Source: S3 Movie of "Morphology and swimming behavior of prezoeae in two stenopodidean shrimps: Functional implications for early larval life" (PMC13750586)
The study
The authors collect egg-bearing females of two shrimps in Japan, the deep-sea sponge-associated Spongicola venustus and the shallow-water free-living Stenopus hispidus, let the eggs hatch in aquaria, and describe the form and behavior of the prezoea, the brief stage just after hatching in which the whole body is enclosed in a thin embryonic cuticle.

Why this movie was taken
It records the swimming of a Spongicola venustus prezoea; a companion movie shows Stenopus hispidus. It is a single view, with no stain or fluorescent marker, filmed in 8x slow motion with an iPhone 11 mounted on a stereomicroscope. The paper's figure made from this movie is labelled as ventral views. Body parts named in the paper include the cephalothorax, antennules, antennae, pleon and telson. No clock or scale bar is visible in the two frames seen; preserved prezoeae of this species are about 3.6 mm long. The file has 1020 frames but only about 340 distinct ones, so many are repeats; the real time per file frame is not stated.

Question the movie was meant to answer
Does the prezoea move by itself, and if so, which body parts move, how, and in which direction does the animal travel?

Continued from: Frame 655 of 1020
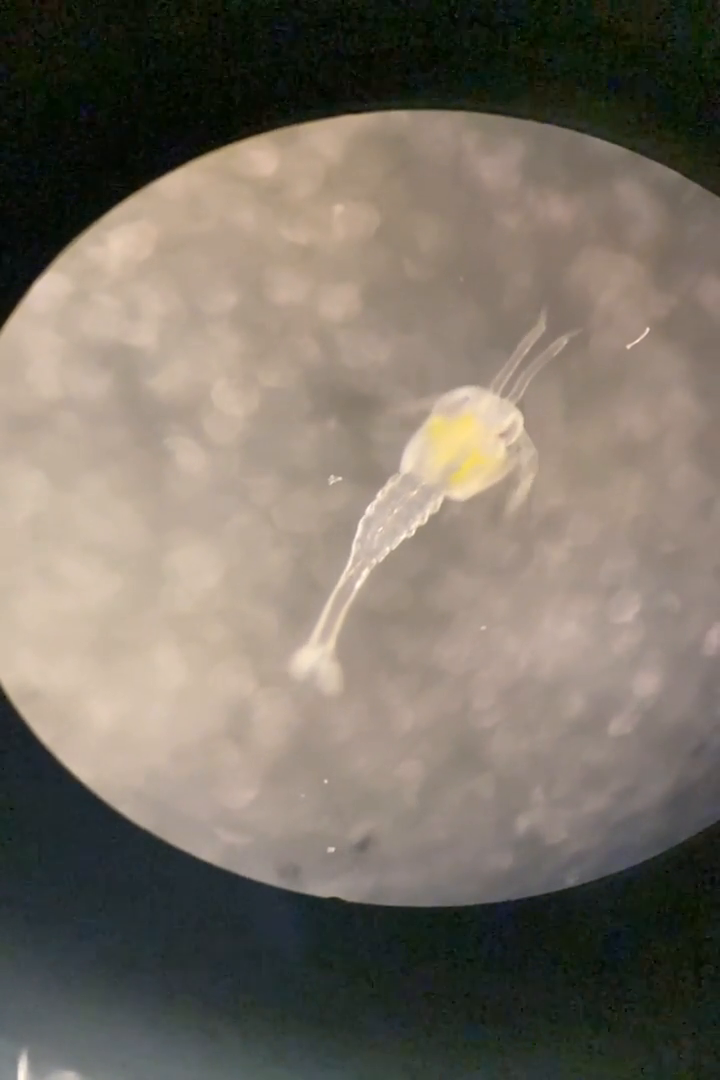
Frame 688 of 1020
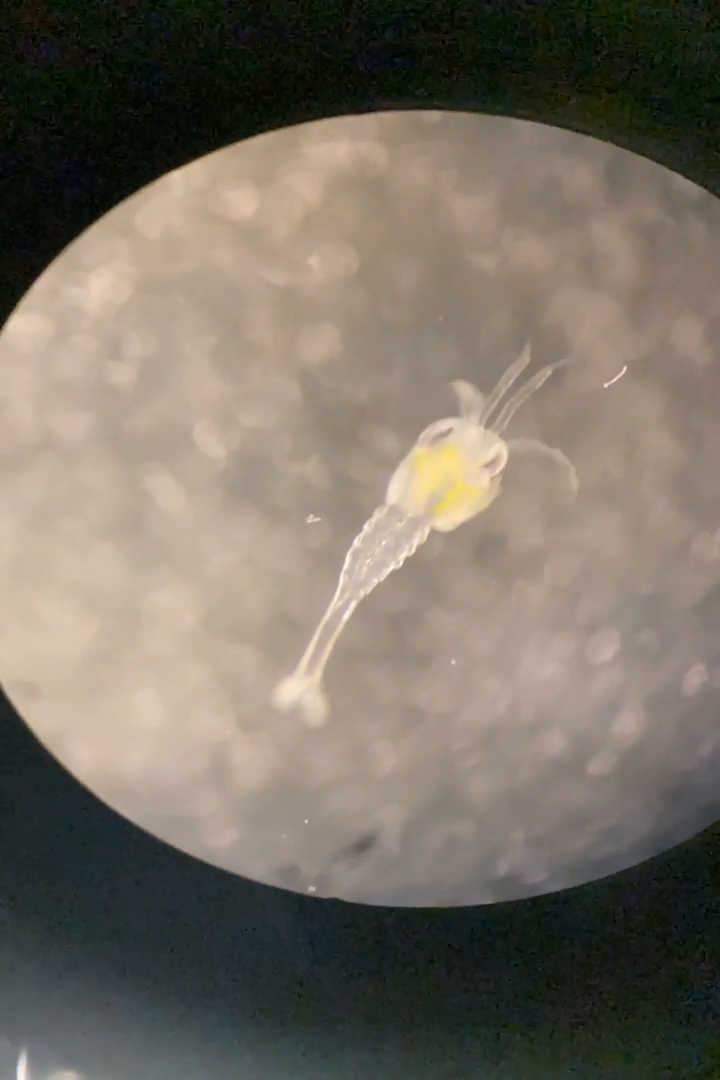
The prezoea finishes one antennal sweep, then makes another between two forward swings. The outer antenna bends into a short hook beside the antennule base as it starts forward and keeps it to forward reach, as it does again now, while the inner one arches forward and wide. After the sweep the inner antenna lies along the cephalothorax and the outer one trails sideways and back.

The sweep takes about 8 file frames and the forward swing about 10, with the inner antenna curved close to the body at first. A quicker backward stroke with a bent, closely held return should favour net thrust.

The end of the first sweep adds about 3% of body length (antennules excluded) over the dish and the second about 4%, but the forward swings give back 1% and then nearly 3%. Net headfirst gain is only 3–4%, so the recent speed-up has not lasted. The heading holds steady, suggesting better-balanced thrust. The pleon keeps a slight, unchanging bend in view and makes no stroke.

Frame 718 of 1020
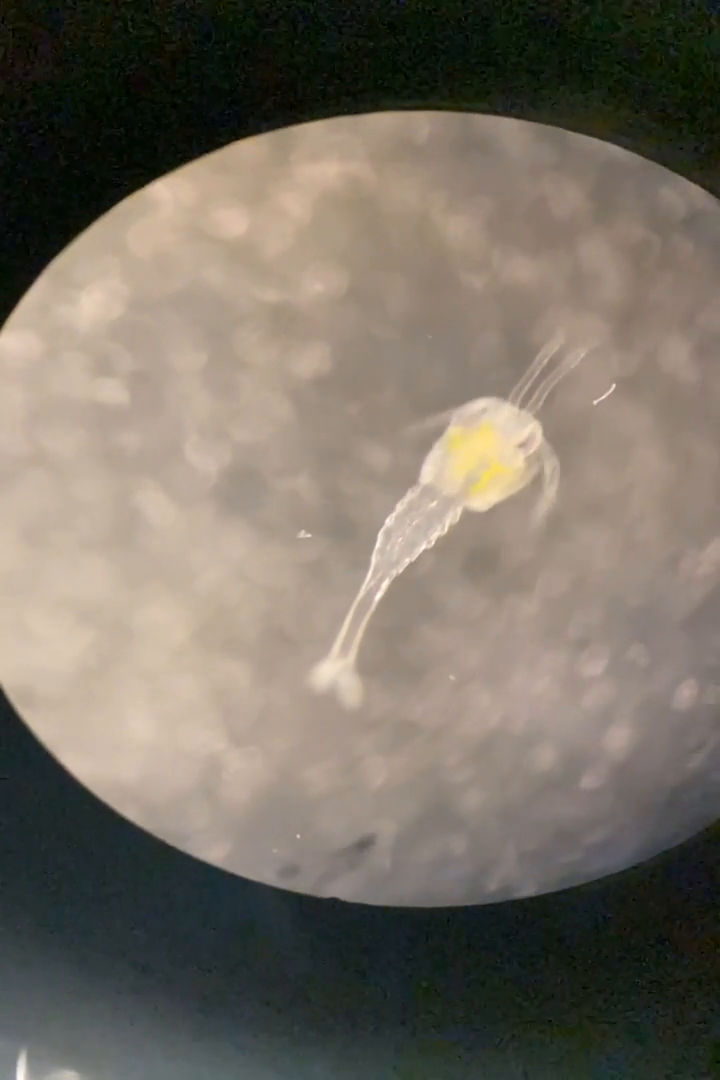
The prezoea regains strong headfirst progress with two paired antennal sweeps, gaining about 17% of its body length (antennules excluded) over the dish. The body barely moves as the antennae leave their forward reach, then gains late in each sweep, as expected if it needs a moment of thrust to accelerate. The first sweep adds 7–8%; the second has already added about 10%, one of the largest gains so far. On the intervening forward swing the larva keeps its ground, so some glide may offset drag.

The two strokes take similar times but differ in shape: the inner antenna arches wide during the sweep but curves close to the cephalothorax on the way forward, when the outer one briefly disappears from view before showing as a hook. Holding the returning antennae close would reduce drag, favouring net thrust.

The heading changes by no more than about 1°, although the larva drifts slightly toward its inner antenna, through unequal thrust or water motion. The pleon and telson still do not stroke.

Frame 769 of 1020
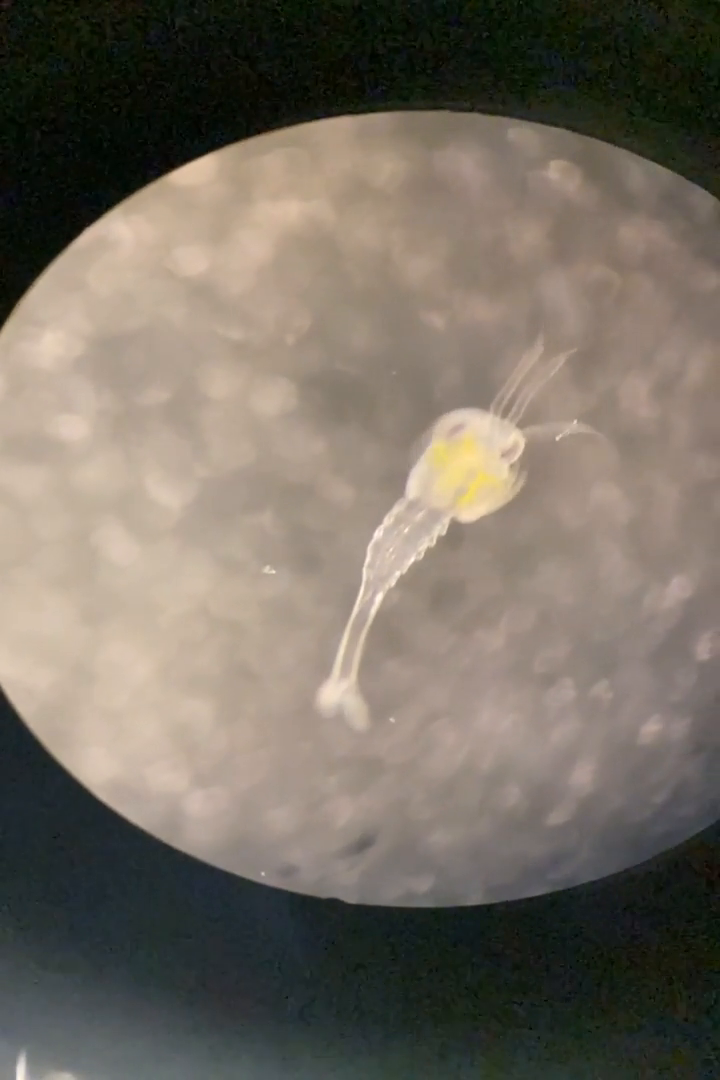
The prezoea keeps rowing headfirst but with fading returns, and its turn now reverses. It gains about 9% of its body length (antennules excluded) over the dish. After finishing the sweep in progress it makes two more. The first adds about 7%, but the second only about 4%, and the forward swings after them each cost about 3%. Rhythm alone therefore does not set speed: how far each antenna sweeps, or how it is angled, probably matters.

The antennae now look less well matched. At forward reach the inner one extends forward and sideways while the outer one is lost against the head, through a timing mismatch or foreshortening in the rolled body. The slender blade along the inner flank of the cephalothorax is not an antenna. It stays with the body and is probably a thoracic limb or mouthpart exposed by the roll.

The body swings about 4° toward the outer antenna, against the earlier turn, so "inner" and "outer" no longer describe its path. This weakens any fixed bias in thrust, though water motion may contribute. The pleon, slightly bent in view, shows no flexion stroke.

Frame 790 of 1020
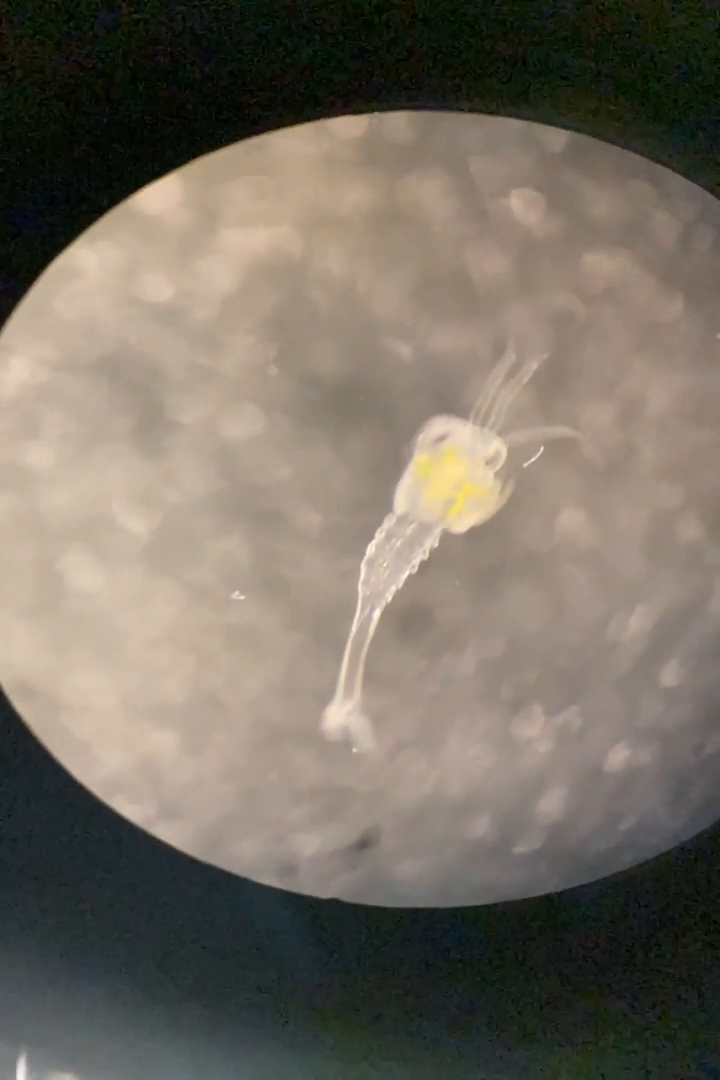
The prezoea completes one full rowing cycle and gains about 6–7% of its body length (antennules excluded) headfirst over the dish. Nearly all of this comes as the antennae sweep back beside the cephalothorax; the return first brings a small further gain, probably residual glide, then a stall.

The heading turns about 4° more toward the outer antenna, almost entirely during the sweep, and then holds. The inner antenna shows the longer arc, so stronger thrust on that side could explain the turn, though body roll may exaggerate the difference.

The mismatch I suggested last time was probably foreshortening: the outer antenna comes into view as the inner one sweeps, then disappears as both return. On the forward swing, the inner antenna's base leads while its tip curves behind, straightening only near full reach. This supports trailing tips as one way of cutting drag. The antennules, pleon and telson again add no stroke.

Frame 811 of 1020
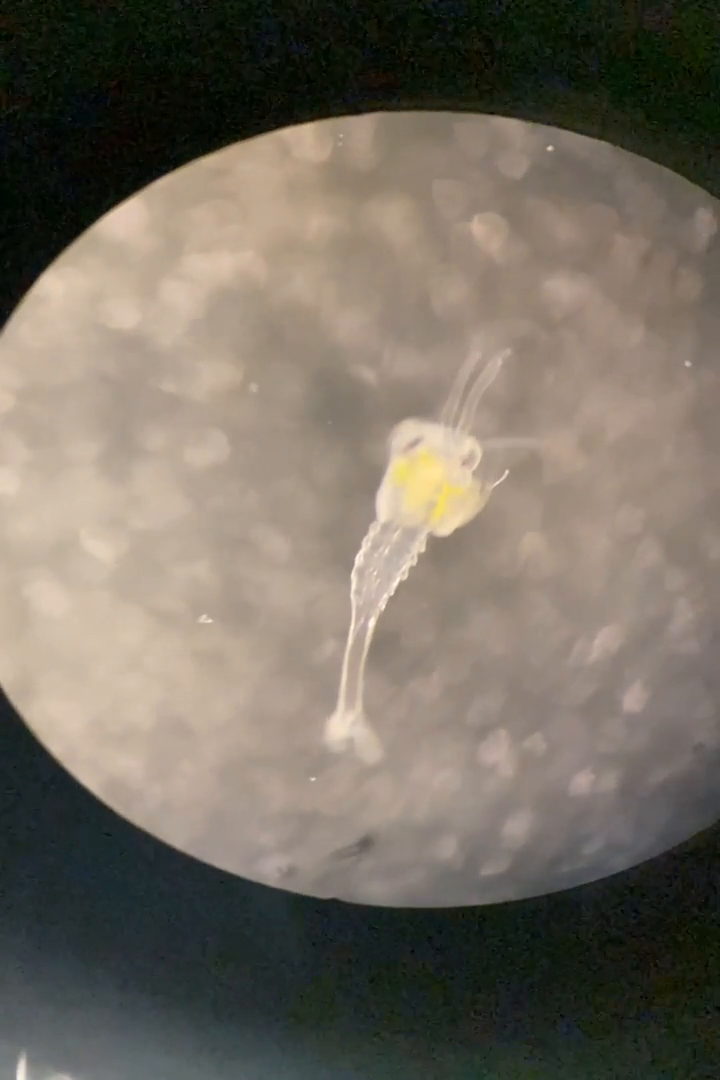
The prezoea completes another full rowing cycle, gaining about 8% of its body length (antennules excluded) headfirst over the dish, and its antennae are back at forward reach, about to sweep. It advances as both antennae pass from forward reach to curved back beside the cephalothorax, glides a little as they start forward, then stalls or slips by less than 1%. The repeat near 20 file frames matches the last cycle, so the rhythm is steady, probably set by a nerve circuit driving the antennal muscles.

The body turns about 5–6° more toward the outer antenna, mainly during the sweep. It pivots near the cephalothorax, with the tail swinging widest. Because the pleon keeps its shape, this is whole-body rotation rather than a tail stroke. Stronger thrust from the inner antenna remains a likely cause, though a pivot so far forward suggests that sideways water motion may contribute.

The inner antenna again returns as a backward-curved hook and straightens near full reach, supporting a low-drag recovery.

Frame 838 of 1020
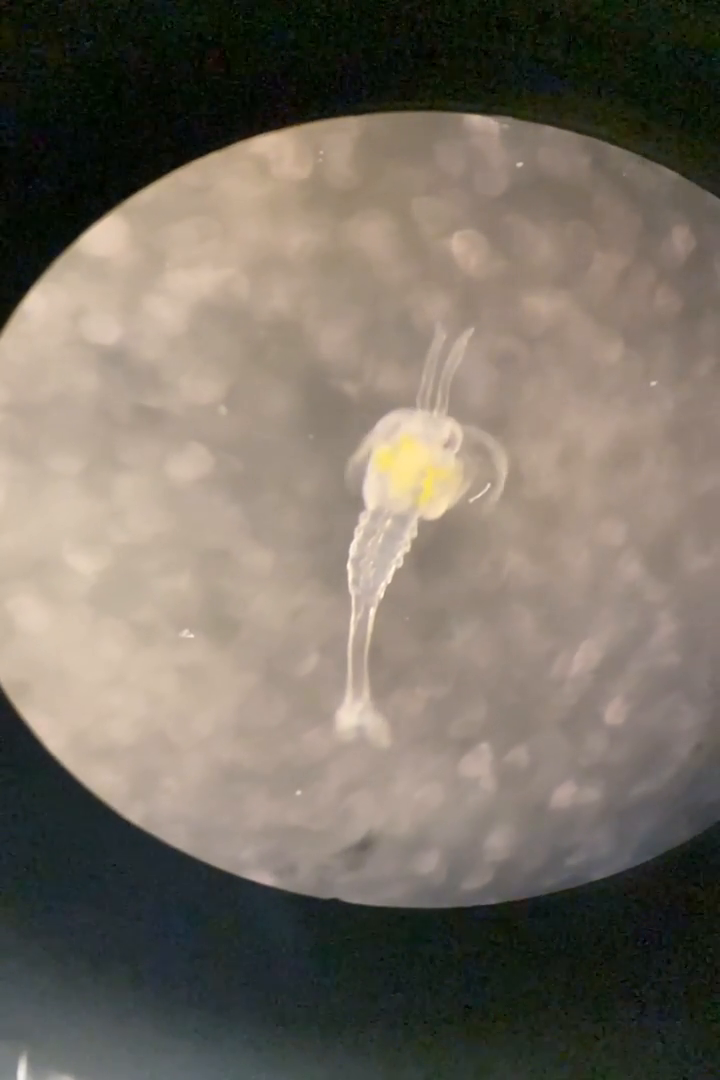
The prezoea completes one rowing cycle and a second paired sweep, and its antennae now lie curved beside the cephalothorax. It gains about 9–10% of its body length (antennules excluded) headfirst over the dish. Each sweep adds roughly 5%, while the forward swing between them first loses about 1%, then recovers as the antennae near full reach. The beat still repeats about every 18–20 file frames, as expected of a rhythmic motor circuit.

The turn toward the outer antenna continues by about 6°, mainly during the two sweeps. Yet midway through each sweep the antennae look nearly mirror-image, in step and similar in length. That weakens my case for a longer inner arc; the clear mismatch appears only at forward reach, when the outer antenna looks short. A rolled body, with the outer antenna reaching partly toward or away from the viewer, could explain this. Specks beside the head also drift toward the outer side, so water motion may contribute. The pleon and telson still add no stroke.

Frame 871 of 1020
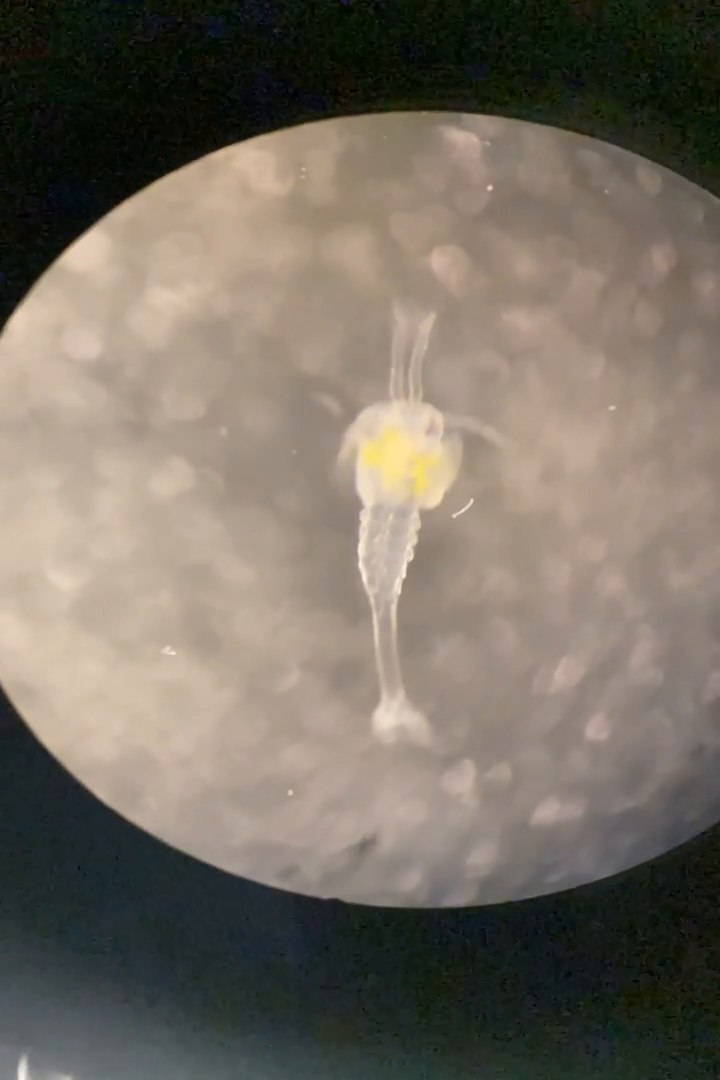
The prezoea completes one full rowing cycle and starts another sweep, but much of this effort now goes with turning. It gains about 8% of its body length (antennules excluded) headfirst over the dish. The opening forward swing costs nearly 2%, the full sweep adds 6–7%, the next return stalls, and the new sweep adds the rest. The beat repeats in about 18 file frames.

The body turns 10–12° toward the outer antenna, its fastest turn so far, mostly in the sweeps. The pleon keeps its slight bend while the telson swings widest, so this remains whole-body rotation.

Specks ahead drift toward the outer side over the dish, while one behind the tail drifts the other way, matching the turn. A speck on the outer side of the head instead drifts toward the larva, so moving water may add to any thrust imbalance but is not a simple swirl.

The thin blade on the inner flank is a small limb: it keeps its place on the body. It stands clear during the forward swing and blurs against the flank in each sweep. It may beat weakly or be pushed by the flow.

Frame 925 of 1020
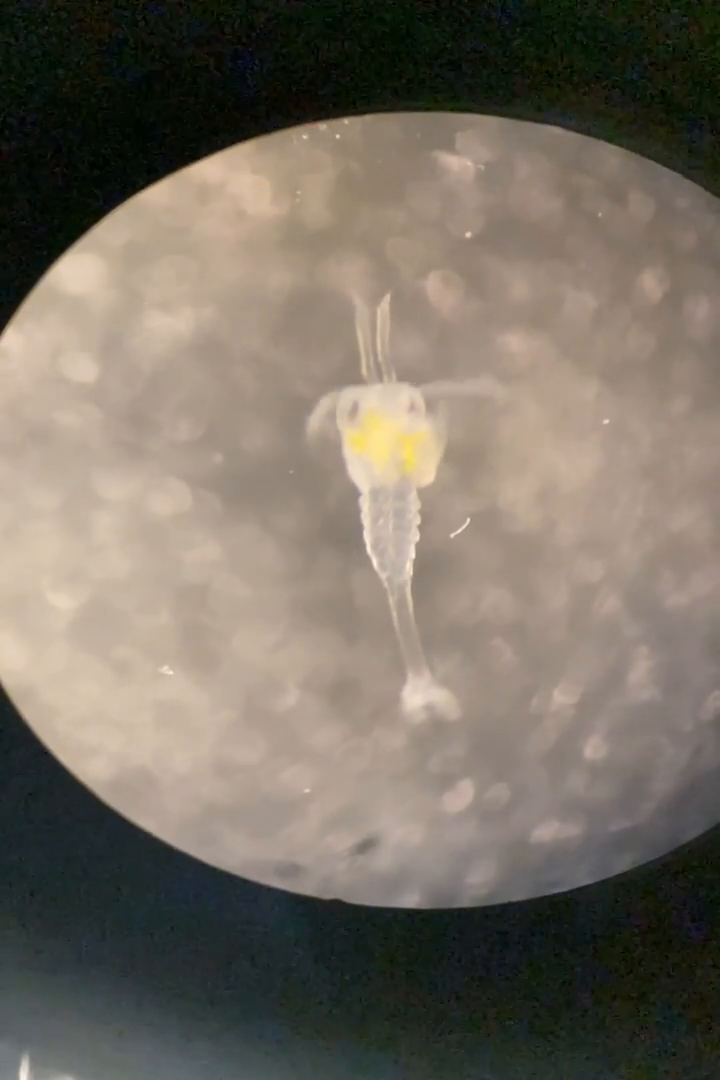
The prezoea finishes a sweep, rows through two more cycles at roughly 20 file frames per beat, and has begun the next sweep. It gains about 11–12% of its body length (antennules excluded) headfirst over the dish. The two full sweeps add about 7% and 6%, and the forward swings after them cost 1–3%. The stall comes at forward reach; the inner antenna, now stretched sideways, is already sweeping, and the body is advancing again.

The body turns another 10–14° toward the outer antenna, at least half of it by the end of the first full sweep. Specks ahead and behind again drift in opposite directions, but smoothly and by an amount equal to only about 3–4° of rotation. Moving water therefore probably explains part of the turn, with uneven antennal thrust adding the rest.

The outer antenna curves back beside the cephalothorax in each sweep and is hidden or hooked beside the eye on the return. A pale streak that overlaps it keeps station with the dish while the head passes, so it is background and not a limb. The pleon and telson still add no stroke.

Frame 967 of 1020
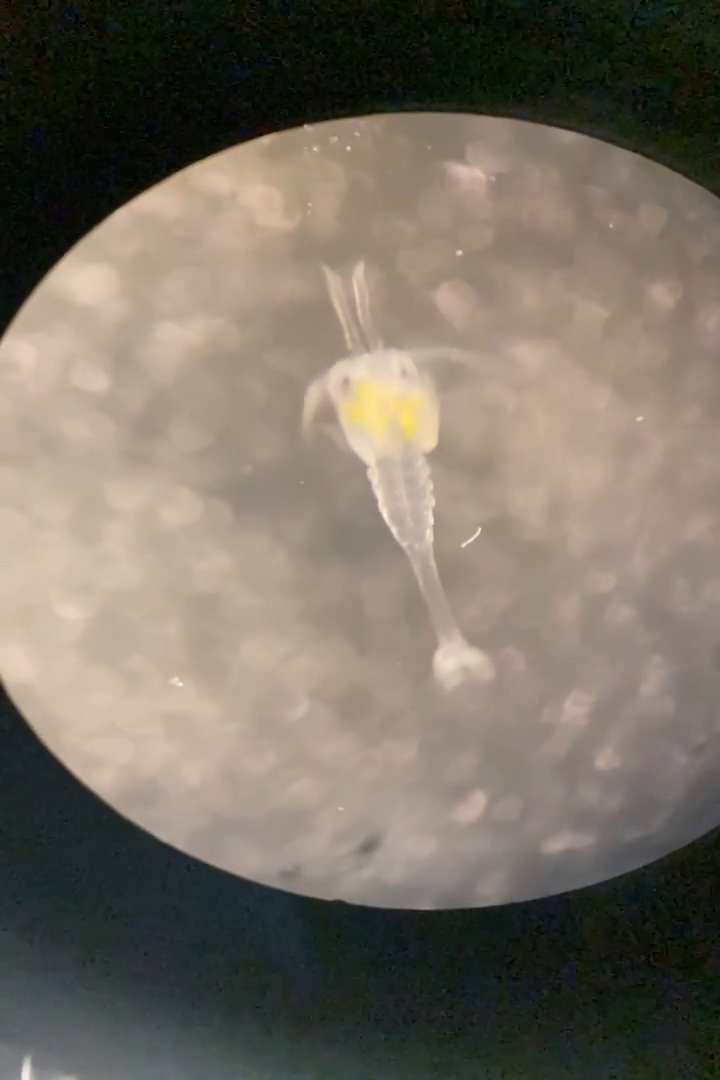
The prezoea rows on through about two more cycles and gains about 13% of its body length (antennules excluded) headfirst over the dish. It finishes the sweep under way for about 5%, makes one full sweep worth 8–9%, and is now partway through the next. Each inner-antenna cycle runs from outstretched sideways to curved back beside the head, then angled forward to full reach and out sideways again. The forward swings cost 1–2%.

The outer antenna repeats its own sequence in step: curved back at the end of the sweep, out of view early in the return, then a short hook beside the eye at forward reach. Its timing matches its partner's, so body roll could explain its different shape.

The body turns another 8–9° toward the outer antenna, but less in the second cycle. Specks ahead and behind again drift in opposite directions, equal to roughly half that rotation, so moving water probably contributes. The pleon and telson still add no stroke.

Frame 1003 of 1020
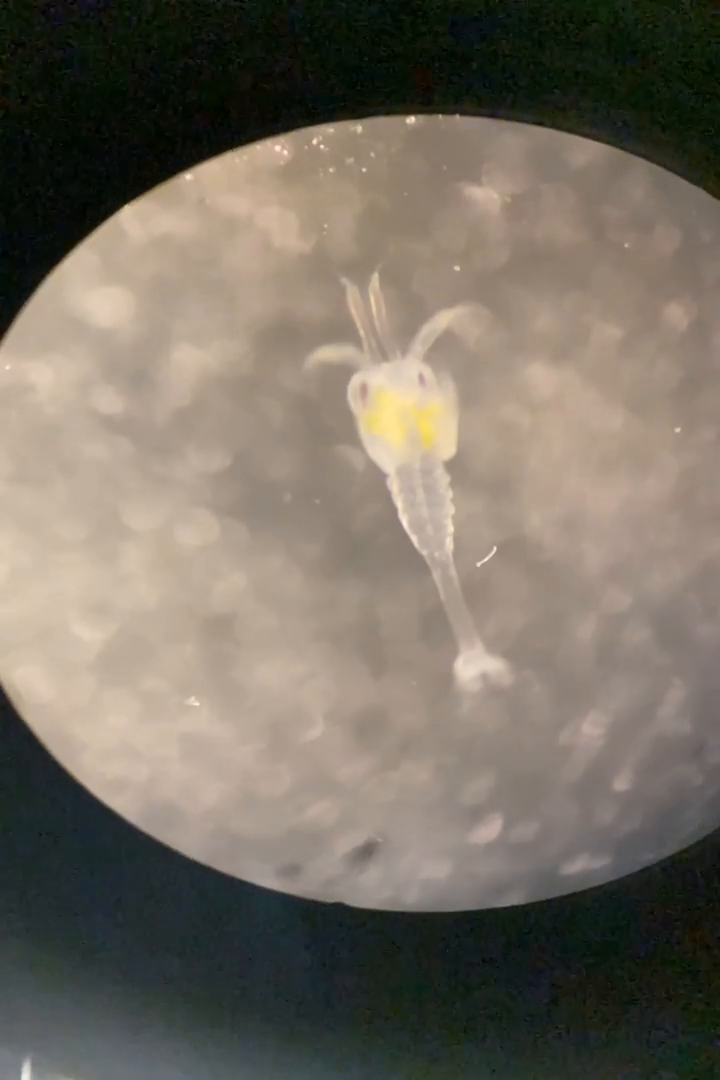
The prezoea is still rowing headfirst, but nets only about 3% of its body length (antennules excluded) over the dish. It finishes one sweep for about 4% and makes one more for about 3%. Each forward swing loses about 2%, and the second leaves both antennae arched forward now. The beat holds near 20 file frames, within its earlier range, so weaker net gain per stroke, and not a slower rhythm, explains the small advance.

The turn has stopped, with heading constant to within about 1–2°. A speck ahead still drifts toward the outer side, so water motion alone is unlikely to have driven the turn. The antennae now look closer to mirror images, the outer one stays visible on the forward swing, and the two eyes again sit symmetrically, so the body has rolled back toward level. That alone could even out the antennae in view, though better-balanced strokes could also be holding the heading.

The pale blade beside the rear cephalothorax shifts with the dish while the larva moves past it, so it is background and not a limb. The pleon and telson still only trail.

